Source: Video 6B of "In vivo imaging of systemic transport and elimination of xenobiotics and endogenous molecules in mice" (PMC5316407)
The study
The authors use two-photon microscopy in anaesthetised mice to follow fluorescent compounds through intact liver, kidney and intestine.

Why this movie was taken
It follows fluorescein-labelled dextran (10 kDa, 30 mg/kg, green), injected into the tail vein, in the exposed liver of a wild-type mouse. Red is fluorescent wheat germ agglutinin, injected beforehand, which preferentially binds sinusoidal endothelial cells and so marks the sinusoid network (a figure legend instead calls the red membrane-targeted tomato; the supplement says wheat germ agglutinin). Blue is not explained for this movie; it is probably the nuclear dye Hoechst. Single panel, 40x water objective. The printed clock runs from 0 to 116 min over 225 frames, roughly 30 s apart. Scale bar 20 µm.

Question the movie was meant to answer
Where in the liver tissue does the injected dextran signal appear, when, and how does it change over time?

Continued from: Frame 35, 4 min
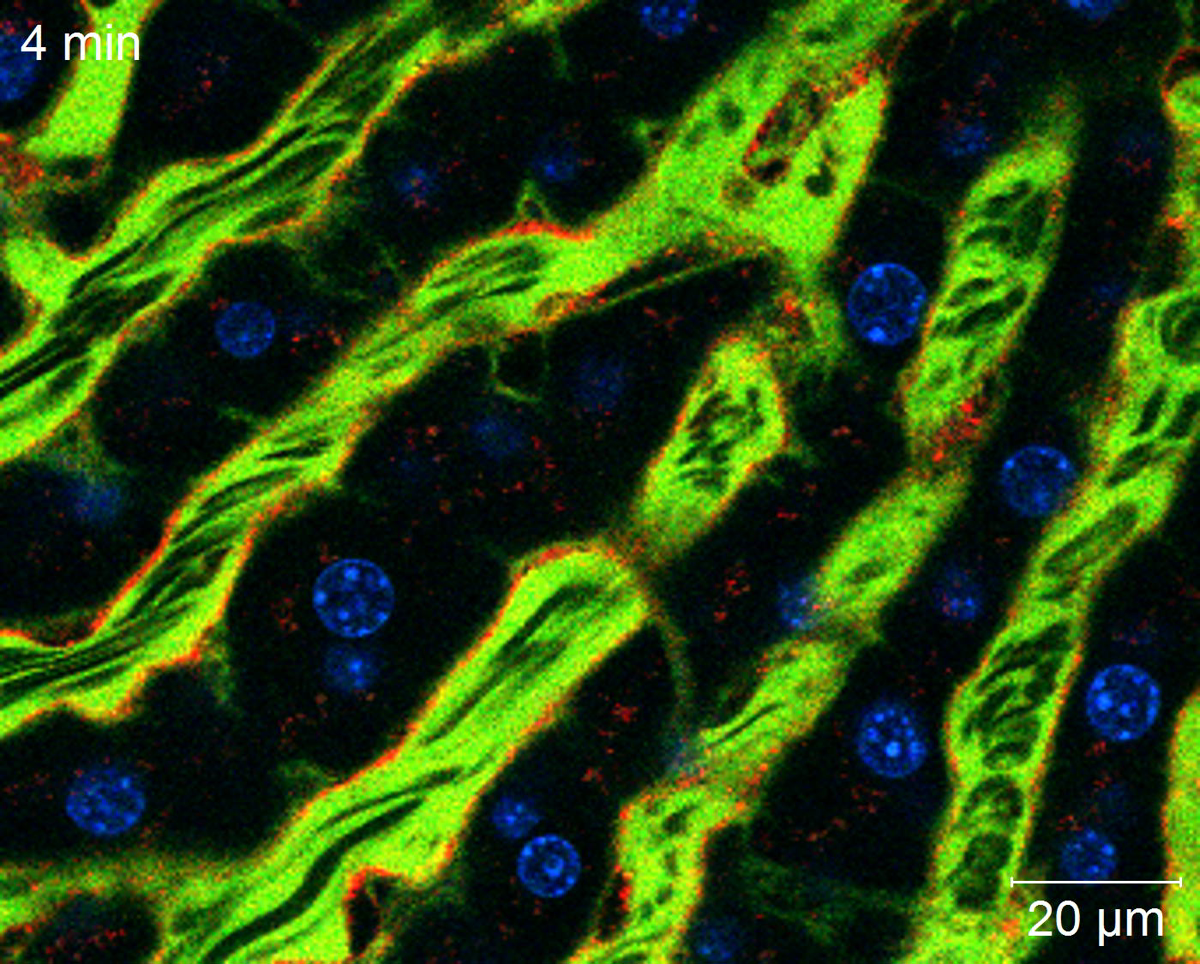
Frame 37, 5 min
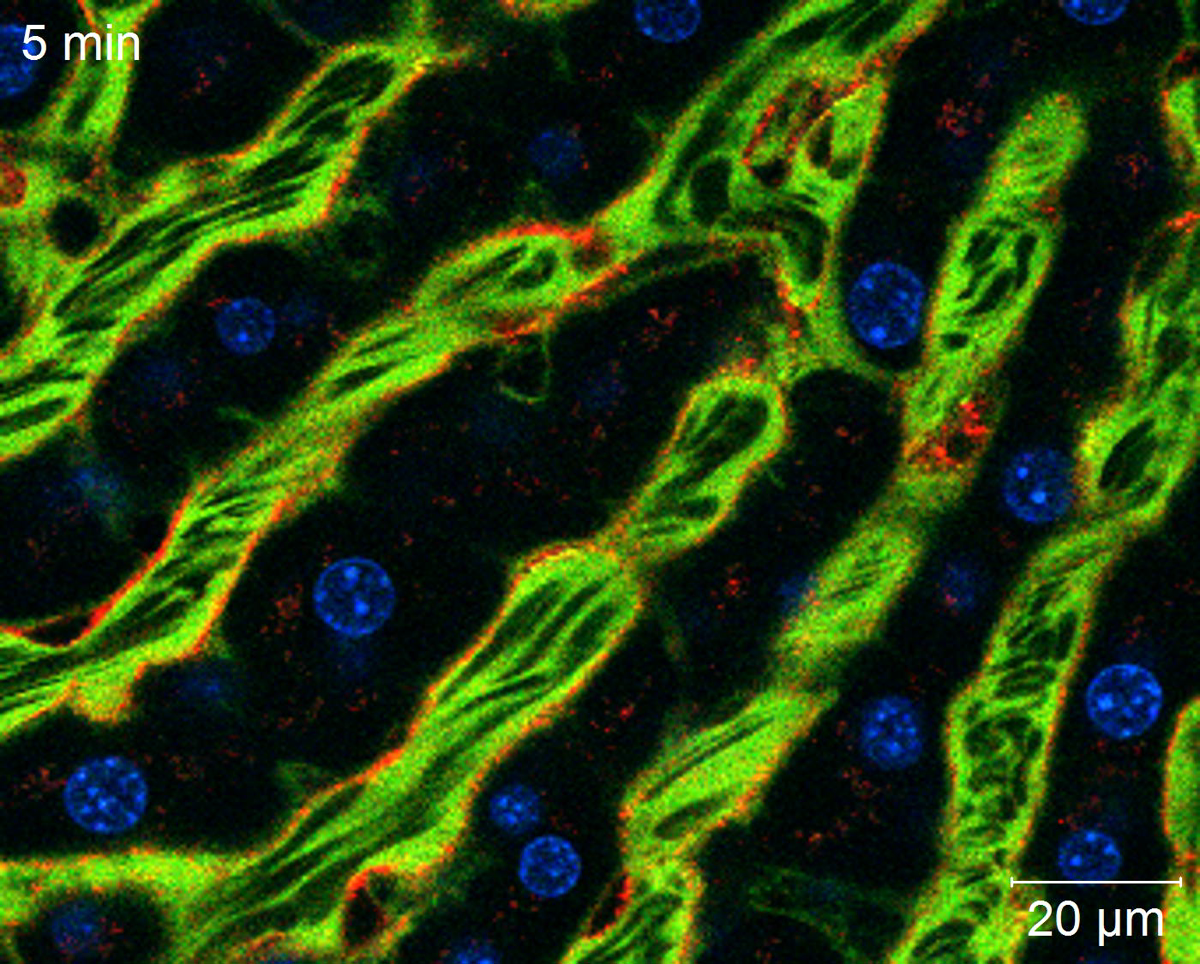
Dextran still sits in plasma and the extracellular spaces open to it, and hepatocyte interiors stay dark. Plasma looks slightly dimmer in several sinusoids, but blood-cell shadows are also denser, so one frame cannot show that clearance has begun.

Blood cells now crowd the wide junction, which carried mostly cell-free plasma just before. One long shadow bends into its tapering outlet, as a deformable erythrocyte, or several in a row, would when entering a narrow passage. Beyond the outlet, a thin dextran-filled bridge skirts a hepatocyte and reaches the neighbouring sinusoid. It is probably a narrow connecting branch or a perisinusoidal recess; its lectin lining is too indistinct to decide.

The bridge was already visible on and off from about 1 min, and it returns here within one frame while the long intercellular thread fades and several nuclei blur or vanish, so the plane has probably shifted again. The probable Kupffer cell beside the bridge sharpens too, its lectin granules surrounding a dark area and still without distinct dextran granules.

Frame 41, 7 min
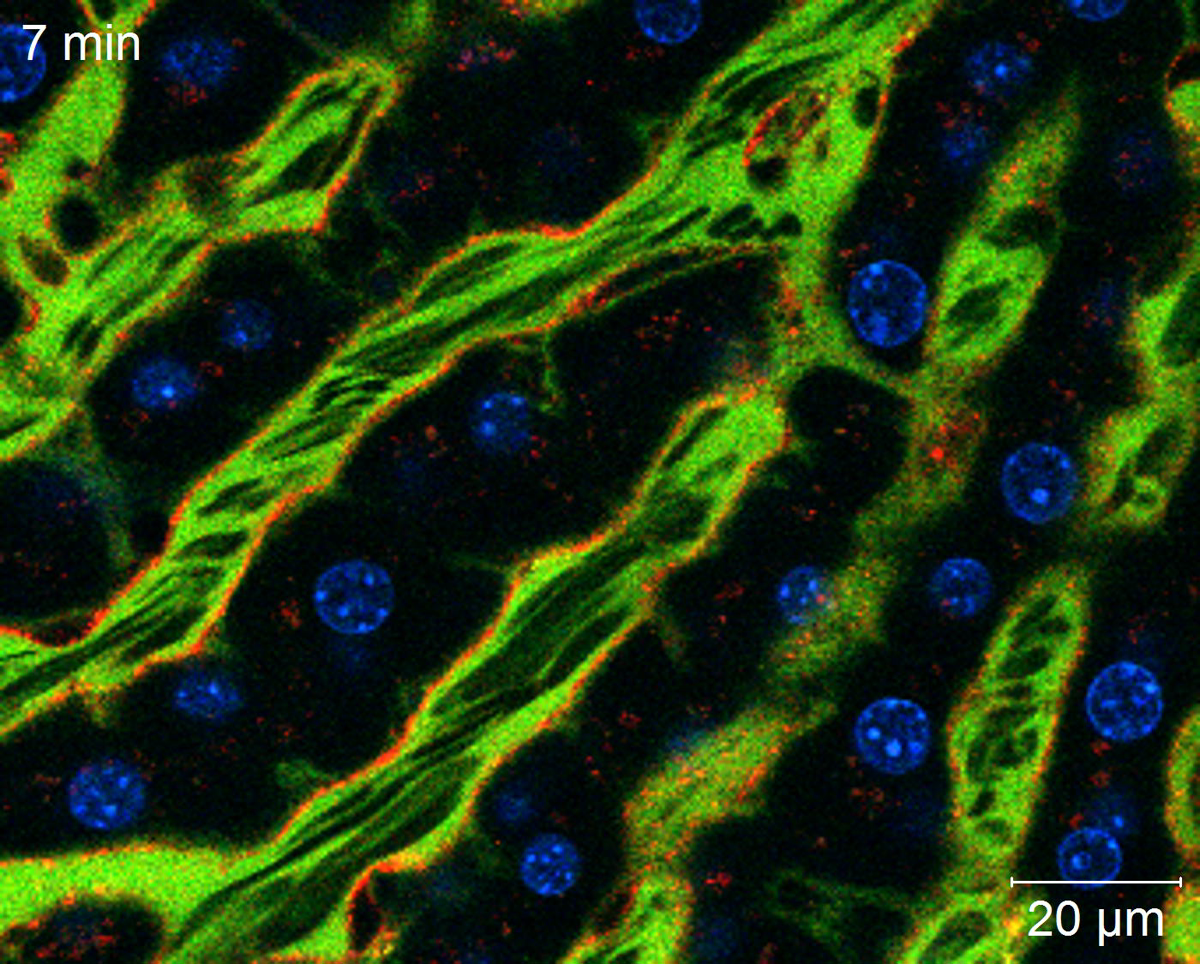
Dextran remains in plasma and its connected extracellular spaces, and hepatocyte interiors stay dark. Plasma may have begun to lose dextran: the brightest plasma in the field is about a tenth below its 4 min level, and the cell-poor part of the wide junction roughly 15% below. The lower-left branch is still as bright as ever, but it also lies better in the current plane, so crowding, focus and early clearance cannot yet be separated.

Two sinusoid segments that had been separated by a lectin-rich neck now share one lumen, with blood-cell streaks running through. The neighbouring sinusoid meanwhile turns hazy, with lectin speckled across its width as if the plane grazes its endothelial wall, and new hepatocyte nuclei sharpen beside it. A shifted plane explains this better than endothelium opening one channel and closing another.

The dextran-filled bridge and intercellular threads come and go without lasting extension, as a fixed network of recesses or narrow branches would. The lectin-rimmed cell stays put in the junction while blood cells are replaced. The dextran-free area at its end is still there, again pointing to a vacuole or nucleus rather than a passing blood cell.

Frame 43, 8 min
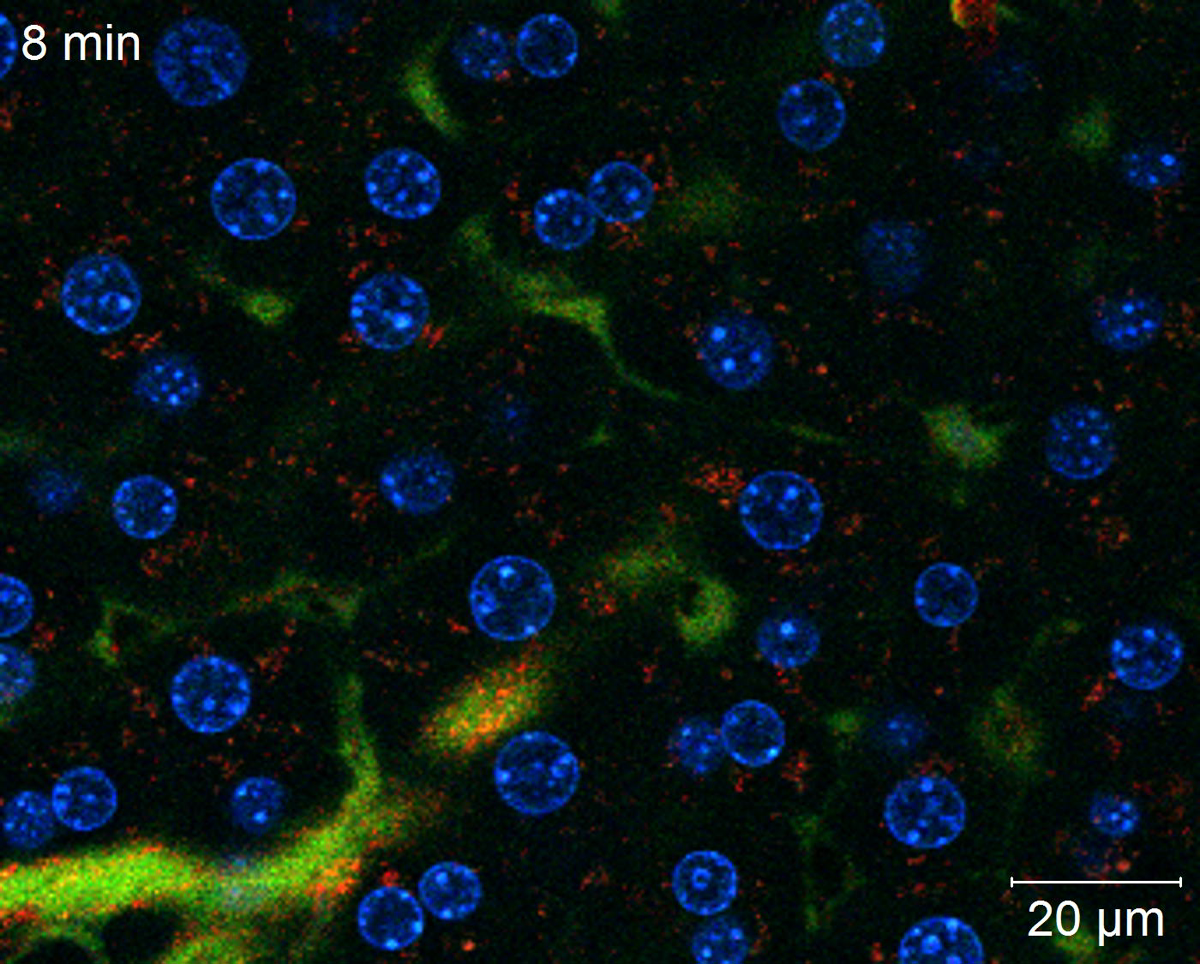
The liver has not lost its dextran or closed its sinusoids here: within one 30 s step the optical plane has jumped to another depth, passing mainly through hepatocyte plates. The long sinusoids were still full and perfused just before. One lower-left sinusoid remains bright at about the same place, and nearly all the hepatocyte nuclei are new, so brightness cannot be read as clearance across this step.

This level samples hepatocytes better, and their interiors still show no clear dextran. Granules beside their nuclei emit mainly in the lectin channel, consistent with autofluorescent lysosomes. Closely paired nuclei recur, probably in binucleate hepatocytes, and some single nuclei are larger, as polyploidy would produce.

Dextran persists in fuzzy patches, probably grazed sinusoid walls, and in angular, branching threads between hepatocytes, probably perisinusoidal recesses. One patch overlaps a faint nuclear-dye signal, possibly a stellate or endothelial cell.

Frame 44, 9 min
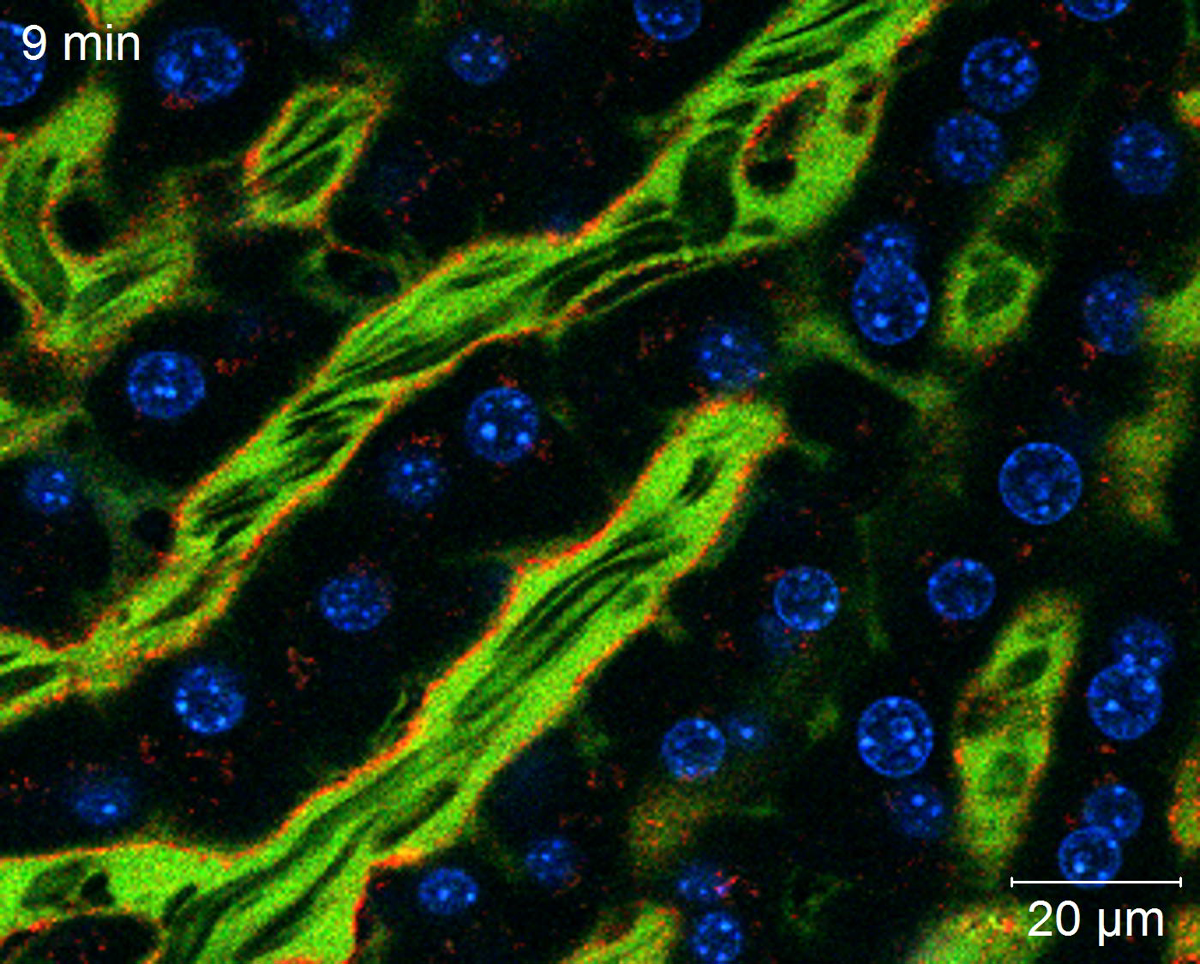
The optical plane has returned to the sinusoids, which are still full of dextran and perfused. This confirms that the apparent loss at 8 min was a change of depth, not clearance or vessel closure. Plasma is about as bright as before the jump, and long blood-cell streaks fill both main sinusoids, so flow continued.

Dextran again stops sharply at hepatocytes, whose interiors stay dark. Outside the lectin-marked endothelium it occupies only short spurs, some rising from corners in the wall, and a few fainter branching threads. After about eight minutes of exposure, this still fits perisinusoidal recesses equilibrated with plasma, with no detectable hepatocyte uptake.

In the wide junction, what is probably the same lectin-rimmed cell remains, supporting adhesion. Its interior is now mostly dark, so the dextran-level signal seen within its outline earlier was more likely plasma in folds or above and below it than internalised dextran. The larger, dim shadow beside it is probably a blood cell partly out of plane.

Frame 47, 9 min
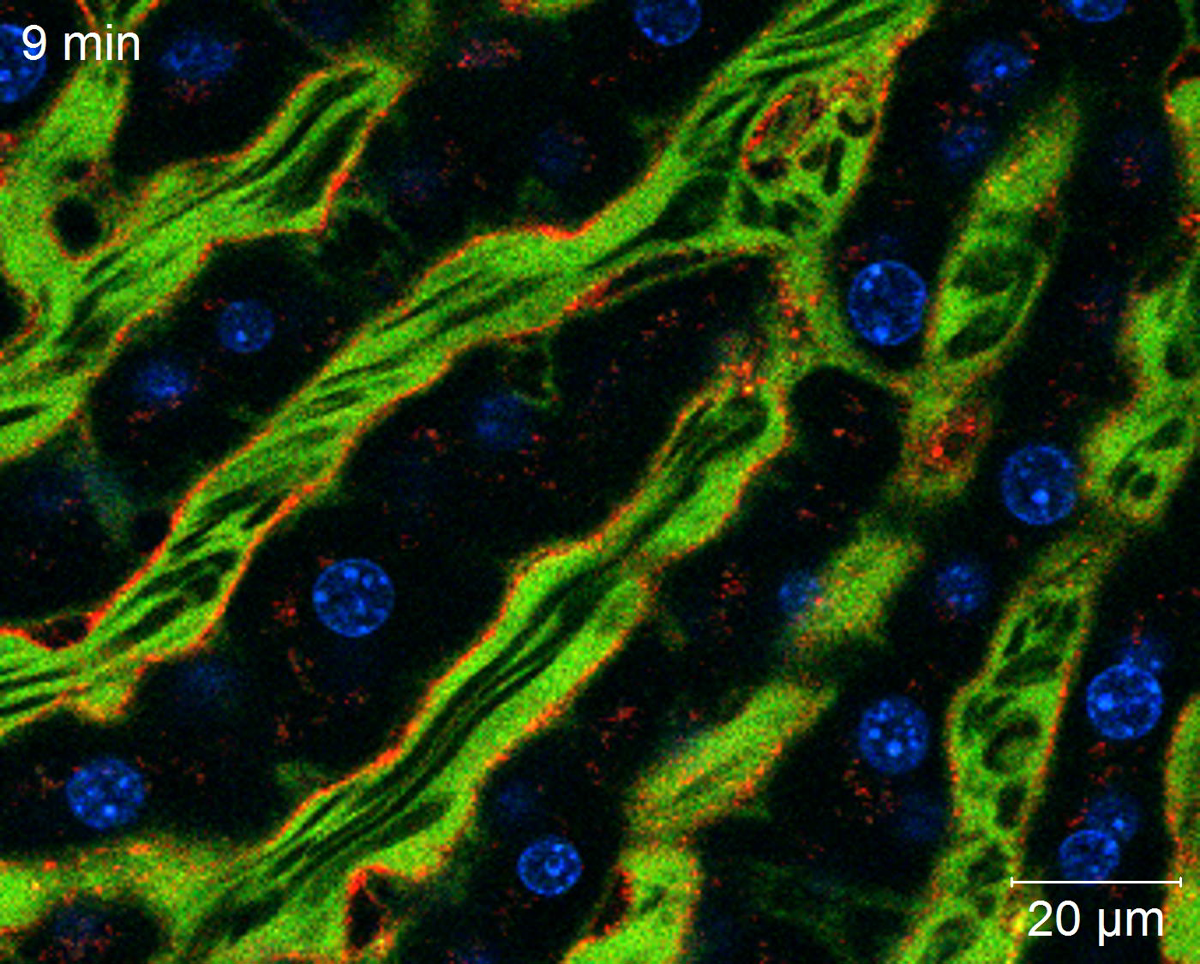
Dextran is still confined to plasma and the recesses open to it, and hepatocyte interiors stay dark. The plane is drifting steadily through the tissue: on the right, sinusoid segments lengthen and sharpen while hepatocyte nuclei beside them fade, so this is more of the same perfused network rather than new vessels filling. This brings the view close to the depth seen at 4 min, yet the brighter plasma is about a quarter dimmer than it was then. Clearance has therefore probably begun.

This depth helps with the bridge I left undecided at 5 min. It now leaves the wide junction as a dextran-filled path, with lectin speckled along its upper part, and curves around a dark, unlabelled area to the next sinusoid. At least that part is probably a narrow sinusoidal branch. Next to it, the probable Kupffer cell reappears with coarse lectin granules.

In the junction, the lectin-rimmed cell holds its place but now looks mottled, with lectin and dextran-level signal, as expected if the plane grazes its folded surface; uptake remains unproven. Compact blood-cell shadows crowd beside it, while long streaks fill the main channels, so flow is probably slower in that pocket.

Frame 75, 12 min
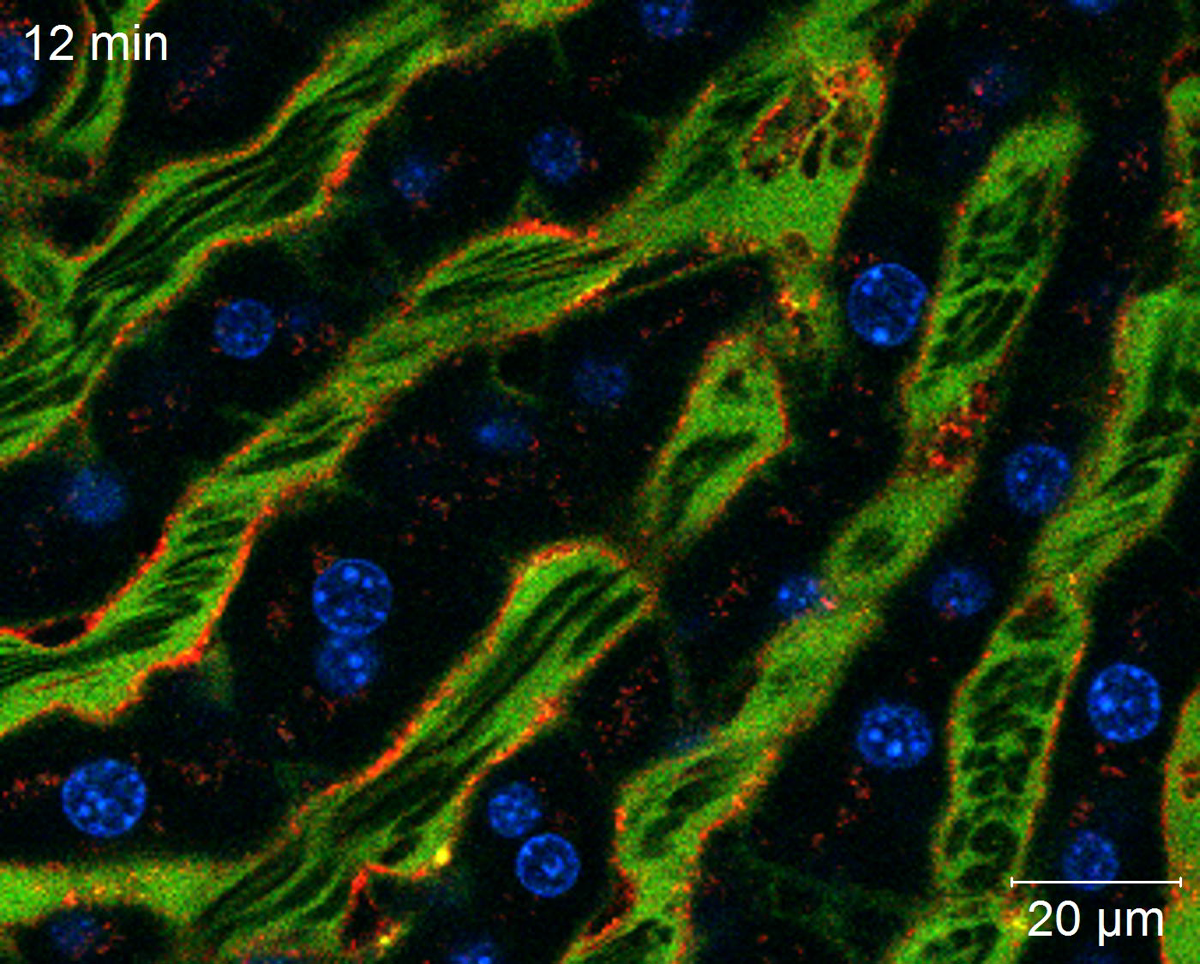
Plasma dextran is clearly falling now. Between 9 and 12 min the brighter plasma loses about another quarter of its signal, leaving it roughly 40% below the 4 min level, and cell-poor plasma in the wide junction falls as much. Nuclei and granules do not dim, so this is clearance rather than a general loss of light. Blood-cell shadows keep changing, so perfusion continues. Hepatocyte interiors stay dark apart from their granules, which emit mainly in the lectin channel and become more numerous.

Endocytosis is becoming visible in sinusoidal cells. A small spot bright for both lectin and dextran appears on the lower central sinusoid's wall and soon clearly outshines the plasma beside it. Finer spots of the same kind show along the junction's outlet and at the upper edge of the lectin-rimmed cell. They persist as blood cells pass, which fits endothelial and Kupffer cells internalising both, although some overlap of lectin-rich membrane with plasma remains possible. The fixed, probable Kupffer cell farther right still shows mainly lectin granules.

The optical plane continues to drift, which explains the central sinusoid's split and a second nucleus sharpening beside a hepatocyte's first. The intercellular thread seen at 4 min recurs, again ending near a faint nucleus, which supports a fixed recess, possibly beside a stellate or endothelial cell.

